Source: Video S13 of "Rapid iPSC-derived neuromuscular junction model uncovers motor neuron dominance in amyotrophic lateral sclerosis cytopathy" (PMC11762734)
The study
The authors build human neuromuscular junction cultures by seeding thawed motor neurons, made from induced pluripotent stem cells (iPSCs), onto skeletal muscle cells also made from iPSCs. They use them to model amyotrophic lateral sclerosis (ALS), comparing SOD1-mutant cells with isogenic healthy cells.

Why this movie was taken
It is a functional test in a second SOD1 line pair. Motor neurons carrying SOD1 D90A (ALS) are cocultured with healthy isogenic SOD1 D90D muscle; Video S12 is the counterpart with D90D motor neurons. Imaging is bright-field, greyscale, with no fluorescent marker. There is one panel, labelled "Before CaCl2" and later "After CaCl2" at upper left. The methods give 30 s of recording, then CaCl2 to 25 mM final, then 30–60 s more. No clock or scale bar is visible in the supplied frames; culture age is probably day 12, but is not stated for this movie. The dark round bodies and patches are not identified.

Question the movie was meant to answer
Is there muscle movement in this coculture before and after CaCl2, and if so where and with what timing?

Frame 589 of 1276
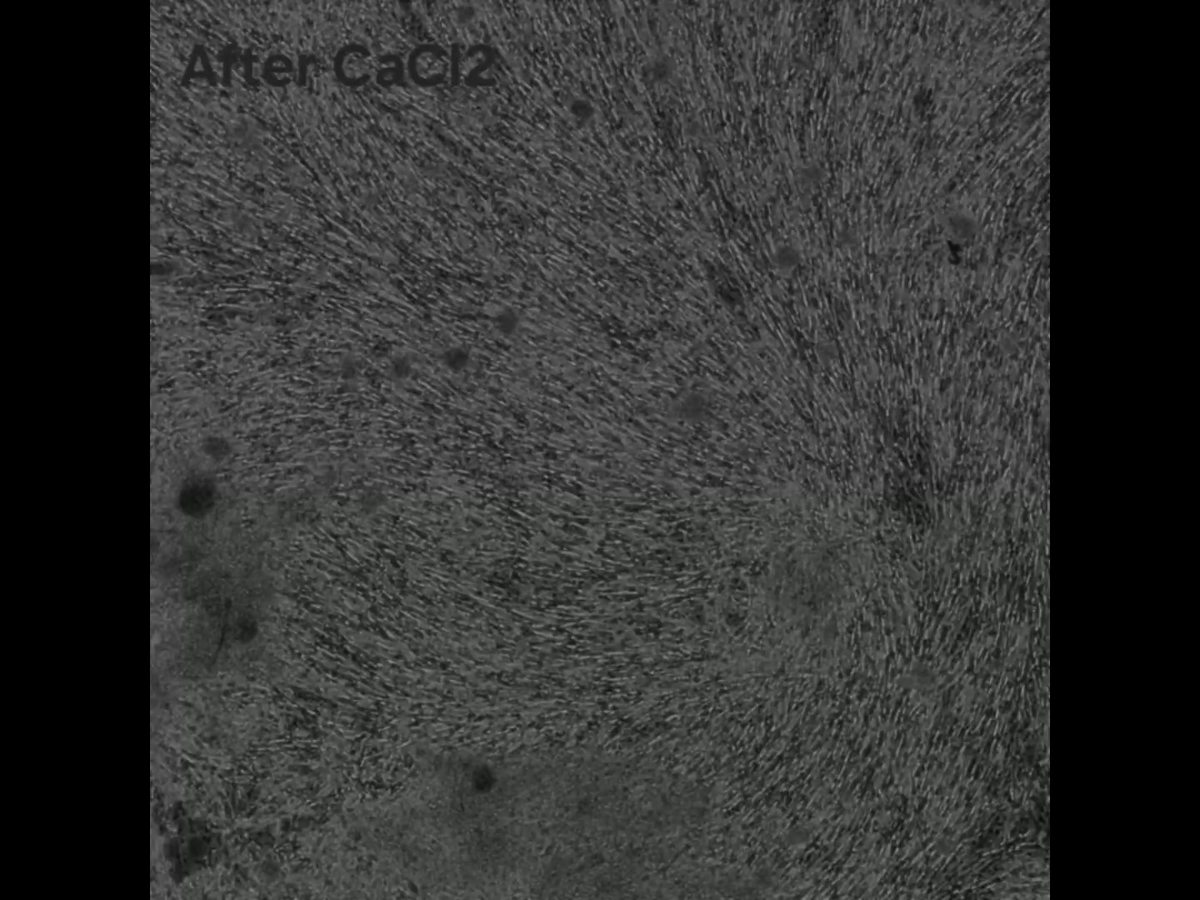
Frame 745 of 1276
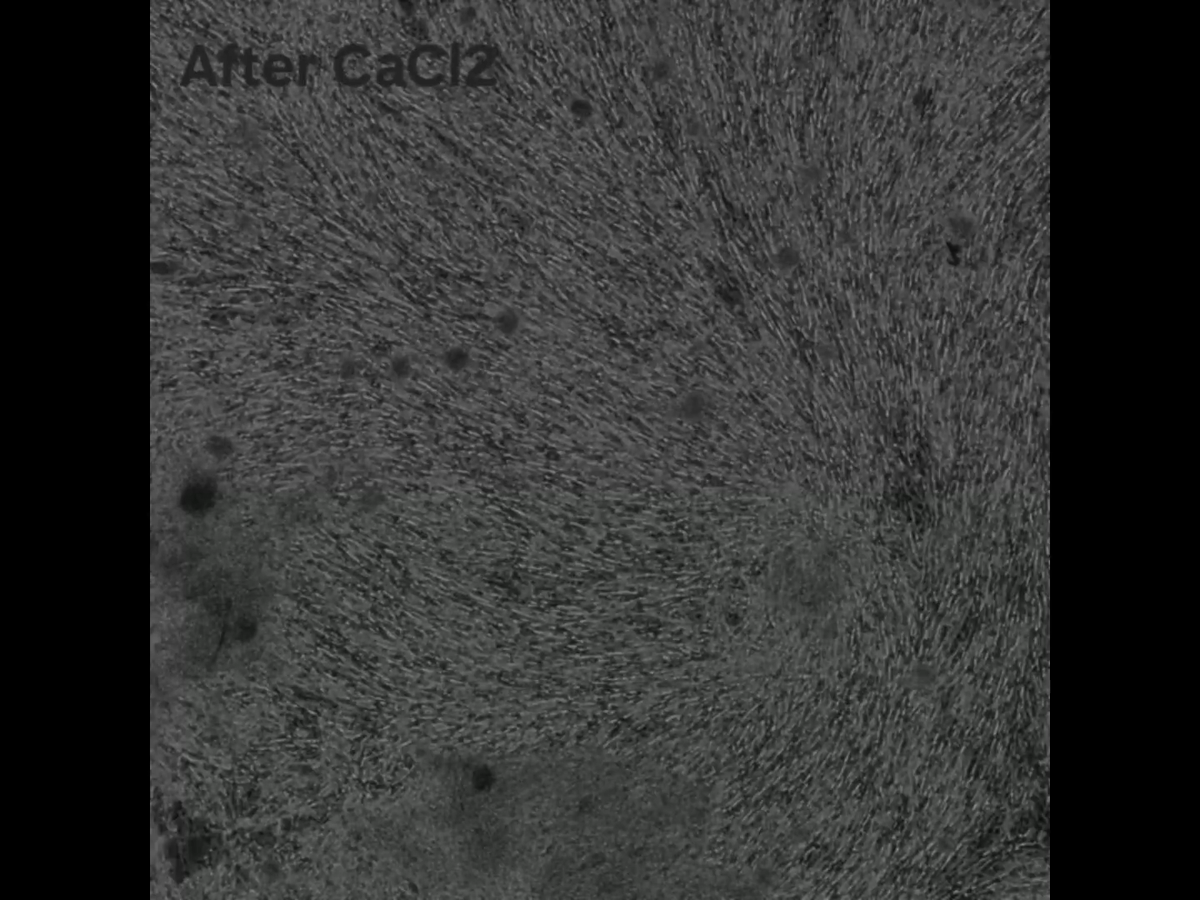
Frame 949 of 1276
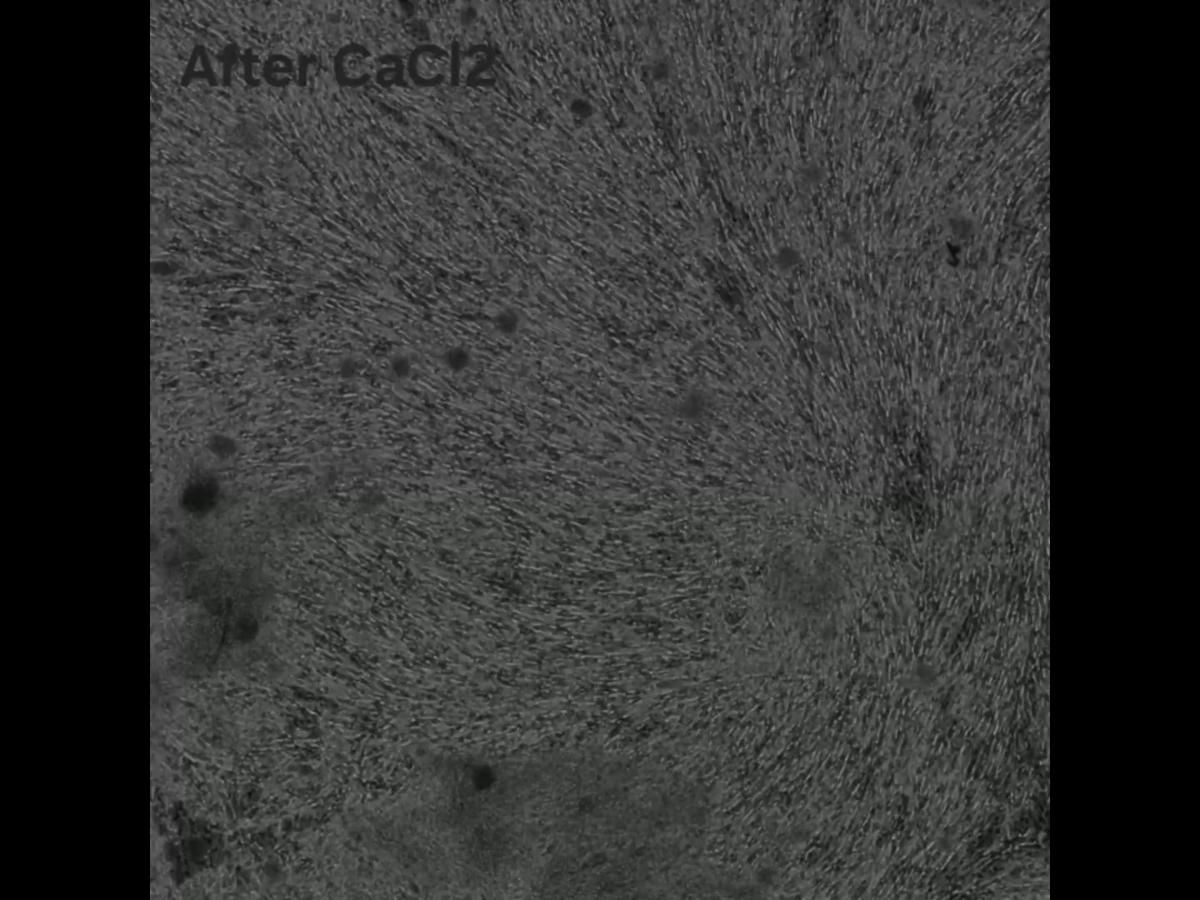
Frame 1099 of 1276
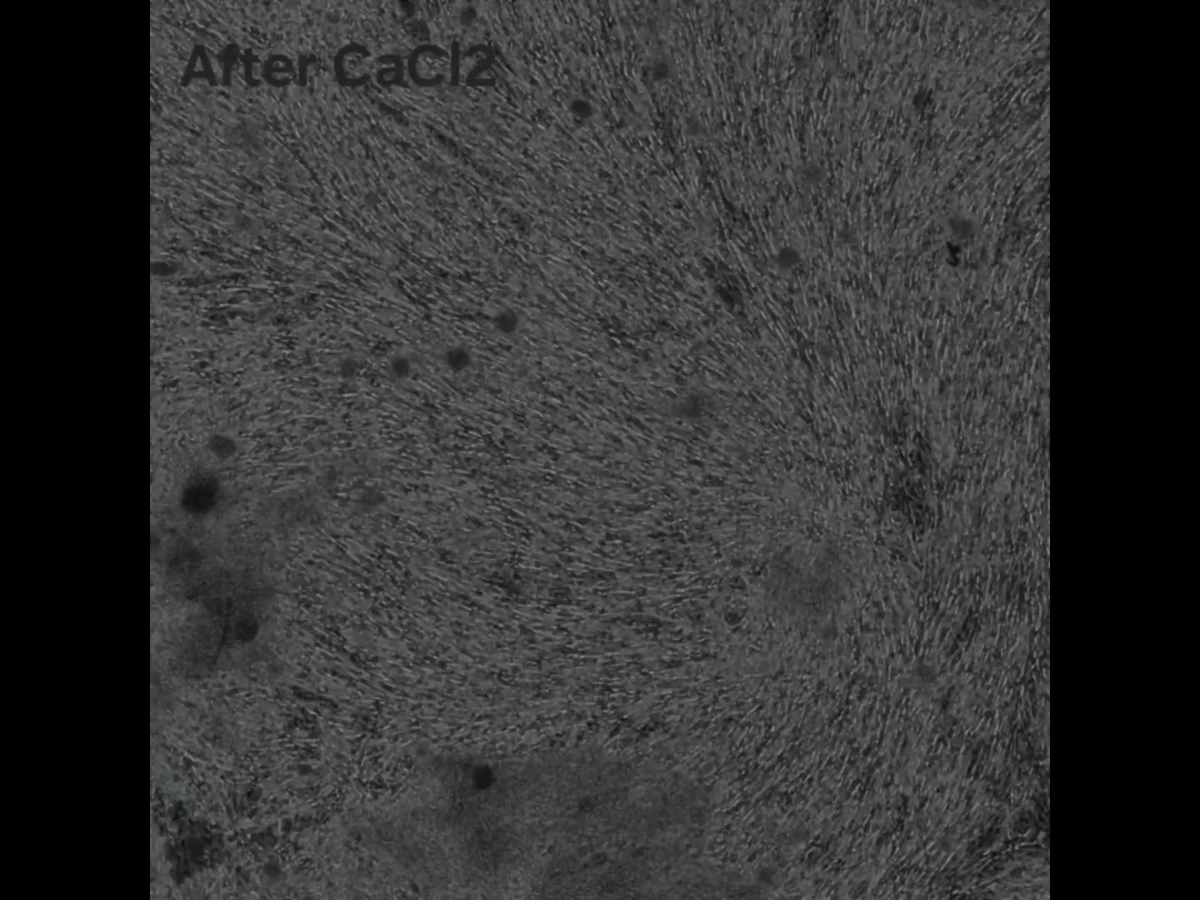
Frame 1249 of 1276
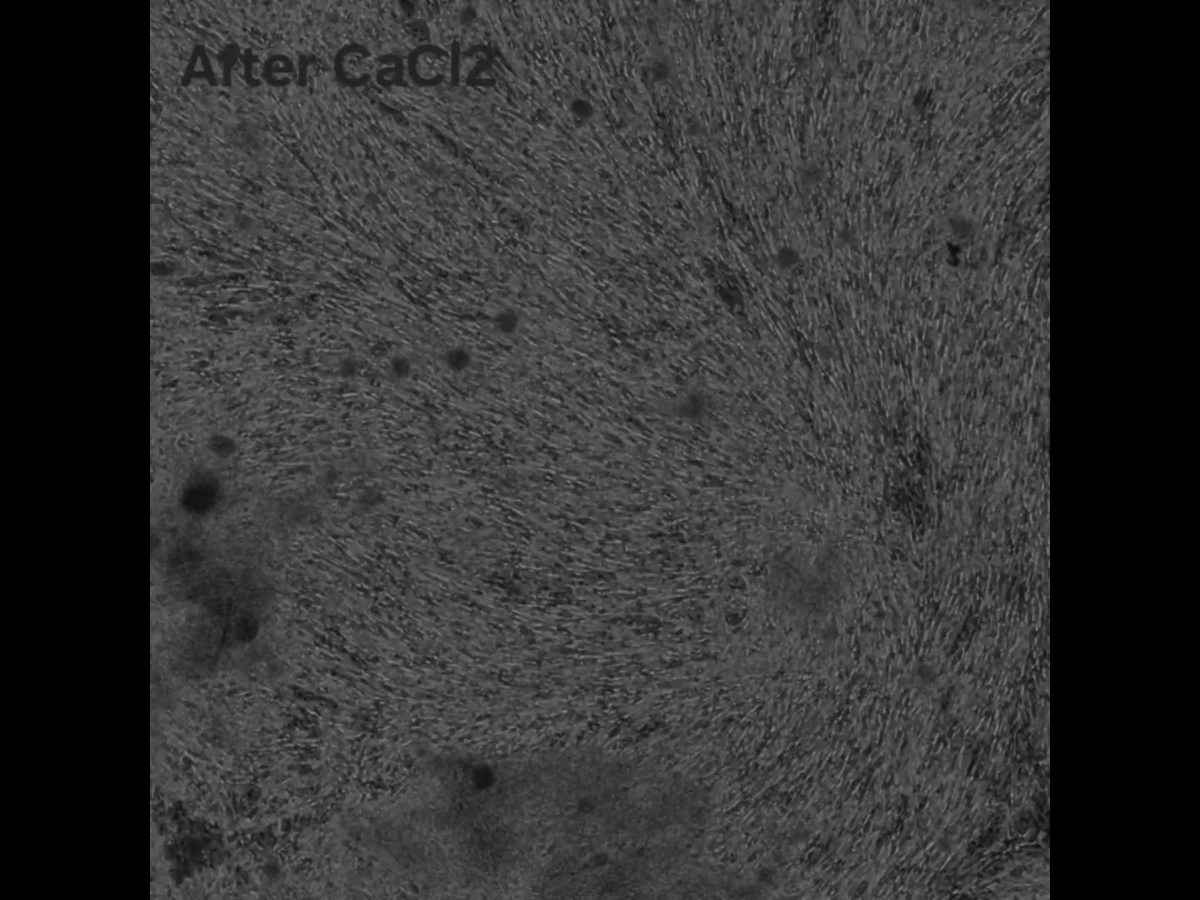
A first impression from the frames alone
One local fibre group pulls slowly inward after CaCl2, holds, then partly returns. Notes 14-18 and the frames show these fibres sliding inward by nearly one per cent of the view, stopping near frame 890, then returning part of the way. The pull is along the fibre axis, and the row of bodies in the open sheet holds almost still. A single rise, plateau and partial decay looks like a contracture rather than a nerve-driven train of twitches. That active shortening causes it is an inference. Possible triggers are a few working D90A junctions, direct calcium action on muscle, or altered adhesion.

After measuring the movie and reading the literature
ALS coculture pulls slowly with no visible twitches
In one movie that the authors describe as almost no response, human muscle grown with ALS-mutant motor neurons pulled slowly along its own fibres after calcium was added, most strongly at one edge, without the repeated movements measured in three other cocultures.

The tests that would settle the cause cannot be run: there is no movie of muscle alone, with curare, with myosin blocked, or of a second D90A culture. What follows is one culture.

The question was whether healthy muscle with SOD1 D90A motor neurons moves after calcium. The authors report almost no response. It does move, slowly. At the left edge the fastest fibres slide inward 7.9 pixels, 0.88% of the view, by frame 889, while the row of bodies in the open sheet moves about 0.6 pixel or less. Before calcium 0 of 441 tiles moved more than 1.5 pixels; over an equal span afterwards 52 did.

The first reader was right about the edge pull but not that it is the only one. Weaker movers are scattered over the field, 15-22 per set of 100-121 non-overlapping tiles. The return is uneven: 39-51% in the upper fibres, 27% in one lower place, 5-10% in other fibres and the dark bodies.

Movement follows the fibres. On all four non-overlapping sets the median angle to the fibre axis is 9-17 degrees, against about 40 for shuffled directions; random shifts on the same tiles give 39.5, so the tracker does not create this. That favours muscle shortening over a stage or lens-like shift. A focus change does occur but cannot move neighbours so differently.

Some evidence cuts the other way. Displacement peaks inside the frame in only 4 of 13 rows; in 4 others it is largest at the frame edge, so the source may lie outside the view. Poor return in several places fits passive recoil. I put active contracture at about 70%.

S12, S8 and S9 pull slowly too, 3 of 3, and much further: 100, 77 and 82 of 100 tiles exceed 4 pixels, against 3 in S13. They also show fast movement, in 100, 98 and 88 of 100 tiles, against 0 in S13. Pulses below about half a pixel would be missed, and compression may hide small ones. So the slow part may persist without twitches, or both may be weak.

Onset at the left edge runs down the image (5-7 independent tiles per set). Calcium arriving from the top is plausible, but the other movies show no such order.

Fig. 7G shows a near-flat brightness trace with slight drift and Fig. 6K slow ramps; Fig. 4L and Fig. 7H show that muscle alone responds a little. Nothing read describes a slow pull. A contracture in high calcium would be ordinary muscle behaviour; the useful point is that counting twitches can miss a slow response.

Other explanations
(1) Passive recoil, altered adhesion, osmotic shrinkage, or a push from tissue outside the view: about 20%. For: little return in the lower fibres; largest displacement at the frame edge in 4 of 13 rows; slight creep of the left cluster before CaCl2 (0.6 px per 288 frames). Against: movement follows the fibres in scattered patches; internal peak in 4 of 13 rows; 27-51% return in some upper and inner fibres.

(2) Optical shift by CaCl2 mixing, meniscus or focus: about 8%. For: row bodies darken (19-26 to 30-33 grey levels) and fine contrast falls slightly; a field-wide 0.45 px shift accompanies injection; onset is ordered from the top. Against: row bodies stay within about 0.6 px some 120 px from fibres moving 6.8 px; patch (100,600) moves 0.4 px by 889 (0.85 by 1249); direction follows fibres.

(3) Compression artefact: about 2%. Steps at key frames exist, but the bend is continuous between them in the kymograph. Compression could also erase small twitches.

(4) Twitch train: none found, 0 of 100 tiles above 0.2 px rms, limit about 0.5 px pulses. Fig. 7H plots some D90A regions at about 5-11 contractions/min, so twitches occur in this condition elsewhere.

(5) Fused drive through surviving D90A junctions against direct calcium action on muscle: cannot be separated here; a sub-case of contracture.

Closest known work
NEAREST OPENED: PMC11762734 (source): same movie and test, 'almost no response', brightness and counts. Left as new: in this one movie, a slow along-fibre pull without detectable fast movement.
PMC11222430 (opened in passages): D90A iPSC muscle with altered acetylcholine-evoked calcium responses; there the muscle carries D90A, and no slow pull after CaCl2 in the passages read.
PMC11047953 (opened in passages): contraction of iPSC muscle can detach cultures; bears on S12 tearing and on the recoil rival.
PMC9361872 (abstract opening only): prolonged endplate contractures in mouse muscle under cholinesterase block.
PMC8346474, PMC9973451 (abstract openings only): human ALS junction models.
Seven searches gave no twitch-free slow pull in D90A coculture; the search covers open titles and abstracts only.

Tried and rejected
First registration failed on a library argument; replaced by windowed cross-correlation. Single-group reading rejected: scattered movers on all four lattices. Whole-sheet contraction rejected: global linear strain -0.16% in x, +0.04% in y. A push from outside the frame was first rejected on one row; 13 rows show that it is excluded in only some. 'Lower fibres hold almost everything' corrected: (135,450) returns 27%. 'No twitches' narrowed to none above about 0.5 px. Onset order in S8, S9, S12: weak and of mixed sign. S12 absolute displacements are unreliable because the sheet tears. Clock of 10 frames/s rejected against Fig. 7G.

